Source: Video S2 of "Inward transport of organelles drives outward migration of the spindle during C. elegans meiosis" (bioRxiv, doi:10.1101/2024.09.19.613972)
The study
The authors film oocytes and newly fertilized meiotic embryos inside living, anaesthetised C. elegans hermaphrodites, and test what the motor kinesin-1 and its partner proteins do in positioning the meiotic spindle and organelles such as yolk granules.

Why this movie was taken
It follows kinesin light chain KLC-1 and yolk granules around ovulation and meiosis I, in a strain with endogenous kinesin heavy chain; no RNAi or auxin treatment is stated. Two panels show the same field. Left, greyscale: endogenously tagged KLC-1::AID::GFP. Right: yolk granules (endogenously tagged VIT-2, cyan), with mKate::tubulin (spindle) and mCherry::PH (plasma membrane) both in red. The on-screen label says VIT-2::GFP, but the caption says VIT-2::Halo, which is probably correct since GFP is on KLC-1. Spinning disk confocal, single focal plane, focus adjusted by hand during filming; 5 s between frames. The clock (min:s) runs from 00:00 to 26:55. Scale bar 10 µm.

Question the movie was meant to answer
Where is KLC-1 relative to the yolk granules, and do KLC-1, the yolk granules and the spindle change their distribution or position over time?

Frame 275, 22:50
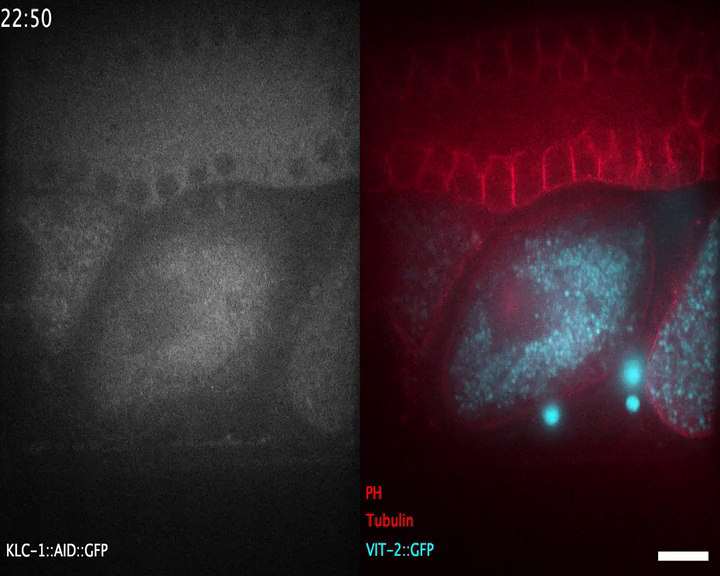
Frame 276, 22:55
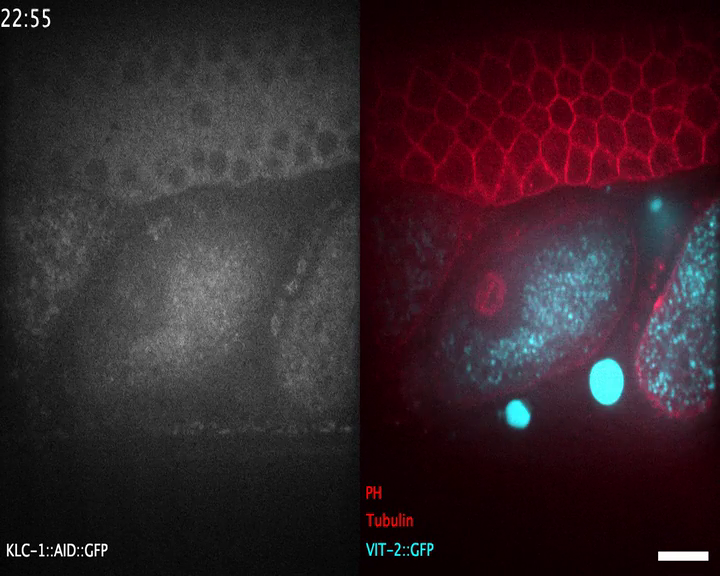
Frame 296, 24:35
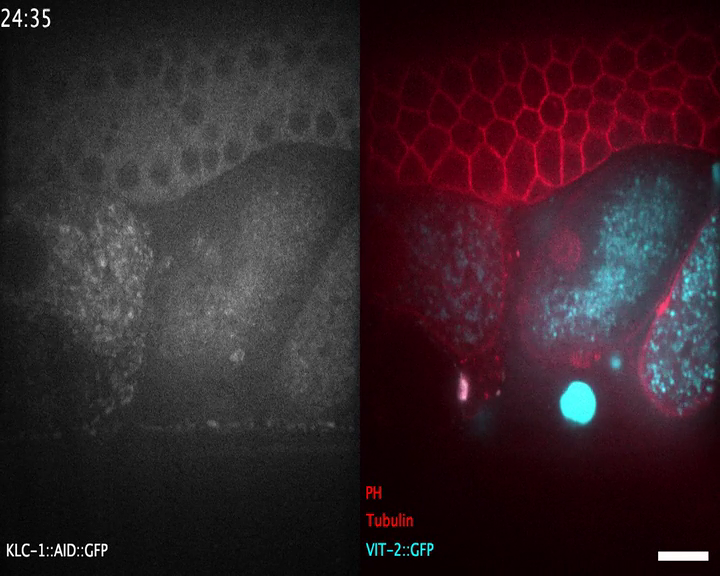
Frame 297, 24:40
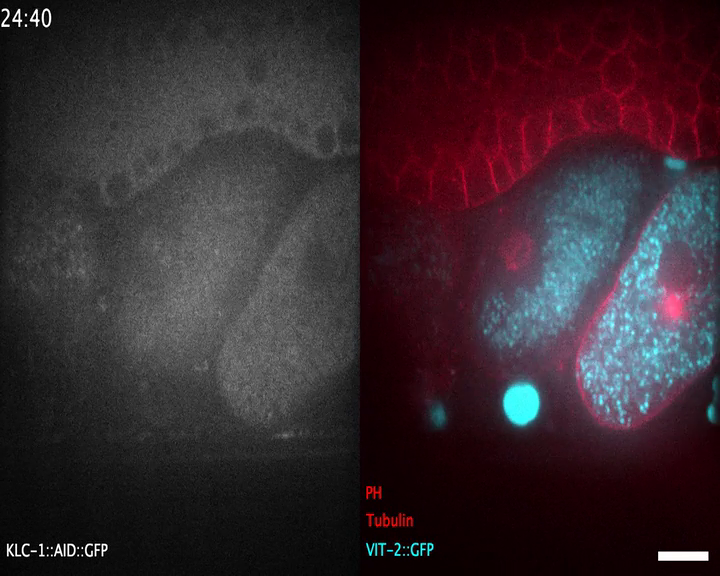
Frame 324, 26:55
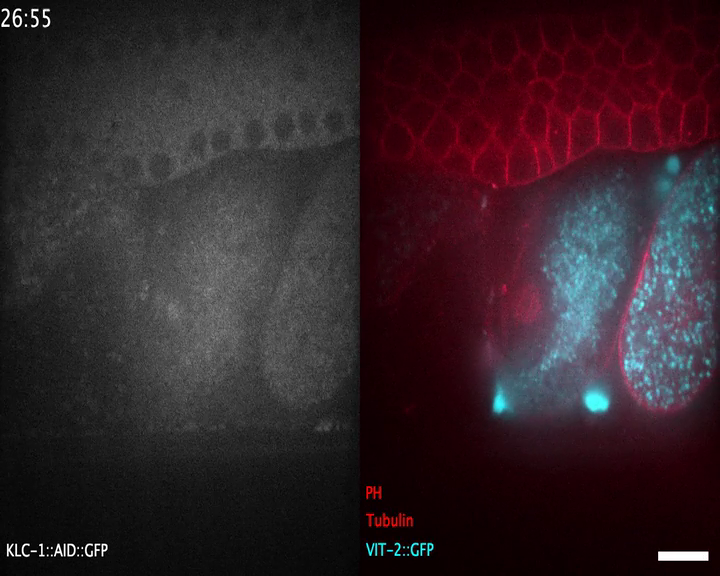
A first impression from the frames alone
KLC-1 loosens from yolk granules, yet the yolk stays packed. Seen: the granule-scale KLC-1/VIT-2 match (about 0.5-0.6 before ovulation) is about half as strong by 22:50-22:55, although VIT-2 granules are still resolved, and yolk keeps a clear cortical rim to 26:55 through two squeezes and several refocusings. Established from the cited work: kinesin-1 packs yolk inward. Inference: the motor link may be needed to build the packed state but not to hold it. Holding could come from a cytoplasmic or ER network, steric jamming, or a small retained KLC-1 pool. Bleaching and depth lower the KLC-1 contrast, so the size of the loss is uncertain.

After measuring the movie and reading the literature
Motor lets go, yolk stays packed: already reported
In one newly fertilized worm egg, a kinesin-1 subunit largely comes off the yolk granules after ovulation while the yolk stays gathered away from the cell edge; this is real in the film, but the authors say exactly this in their text, figure and movie legend.

Kinesin-1 gathers yolk granules into the middle of the C. elegans oocyte while the meiotic spindle goes to the cortex. The first reader noticed that its light chain KLC-1 then loosens from the granules, yet the yolk stays packed. Two tests decisive for the mechanism, acute motor depletion after packing and bleach-corrected 3D imaging, cannot be run on this film. So what follows is an observation in one cell, with one KCA-1 cell alongside.

The loosening is real in 1 of 1 cell. KLC-1 and VIT-2 match at granule scale with r about 0.54 before ovulation, 0.41 just after, 0.35 at 22:55-23:15 and 0.25 by the end. Correcting for motion between channels hardly changes the late values. Normalised by the granules' own contrast, the link falls from about 0.33 to 0.16. In several boxes it is 0.27-0.35 before and 0.10-0.22 from 22:50, without overlap; just after ovulation it overlaps. Pre-ovulation frames degraded to late contrast and noise still give r about 0.51.

An unovulated oocyte exposed to the same light still shows bright KLC-1 granules with r 0.61-0.65 at 24:25-24:35, so bleaching is not the whole cause. One result went against me: when that oocyte was dim and poorly focused, at 23:05-23:55, its normalised link fell to 0.13-0.16 in two of three boxes. Focus can therefore inflate the size of the loss.

Packing persists to 26:55: line profiles show yolk near the membrane before ovulation and a yolk-poor gap of several micrometres afterwards. A shell average failed to show this, so the distances are approximate.

KCA-1 behaves the same way in 1 of 1 cell in Video S1: 0.40 before, about zero afterwards, 0.43 expected if retained. The residual KLC-1 match resembles that in one older embryo next door, which gives no reason to propose a special retained pool.

That the motor builds but need not hold the packed state is inference from timing over a few minutes. Passive slow relaxation would suffice; active holding by another network is untested.

None of this is new. The paper's Results, Fig. 2E-F and Video S2 legend report KLC-1 dispersing while yolk stays packed, and its Discussion infers that positioning is maintained after active transport ceases, possibly through viscosity. Figs 1, 5 and S1 add no test of holding. A later paper (PMC13692239) repeats the dissociation and suggests it may limit packing. What is left here is a measured time course with controls in one cell.

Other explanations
1. Bleaching, depth or focus alone. For: focus changed by hand; the neighbour's ratio fell to 0.13-0.16 in two of three boxes when poorly focused. Against: degraded control keeps r about 0.51; neighbour keeps r 0.61-0.65 when in focus at 24:25-24:35; VIT-2 granules stay resolved. Likelihood 0.08 as whole cause; likely contributes to the size.
2. Motion between exposures. For: best shift recovers part of the 19:05-20:00 dip. Against: changes later values by at most about 0.03 in the main windows. Likelihood 0.03.
3. A small retained KLC-1 pool holds the yolk. For: residual r about 0.25. Against: residual ratio equals that of one older embryo; KCA-1, which the paper finds is required to attach yolk to kinesin, falls to about zero match in one cell. Likelihood 0.1.
4. Active holding by an ER, actin or microtubule network, or by flow. Not tested by this film. Likelihood 0.25.
5. The film is too short to see relaxation. Compatible with the best explanation; limits any claim of 'not needed to hold'.

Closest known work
Nearest: the source preprint 10.1101/2024.09.19.613972 (opened), same cell, same observation, same inference. Left as new: only a measured time course with controls, in one cell. PMC13692239 (passages opened): says KCA-1/KLC-1 are still on vesicles directly after ovulation, then dissociate, and organelles are more evenly dispersed by metaphase II; differs in testing organelle volume and in suggesting that dissociation may limit packing. PMC11288632 (passages opened): yolk and mitochondria packed in metaphase I, KCA-1 required; does not follow KLC-1 on granules in what was read. PMC12598504 and PMC12475937 (search openings only): kinesin-1/KCA-1 and yolk granules. McNally 2010 was not found in the open collection; known only through citations.

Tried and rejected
Automatic yolk masks merged with the neighbouring embryo after 20:05; late values from them dropped, boxes used. Average by distance from hand-drawn outlines did not discriminate packed from unpacked; replaced by line profiles. Earlier KLC-1 loss during spindle assembly (18:20-20:00) considered and not accepted: part of the dip is recovered by channel shift and part after ovulation. The neighbour as a ratio reference at 23:05-23:55 failed in two of three boxes; only 24:25-24:35 is used, and the failure is reported.

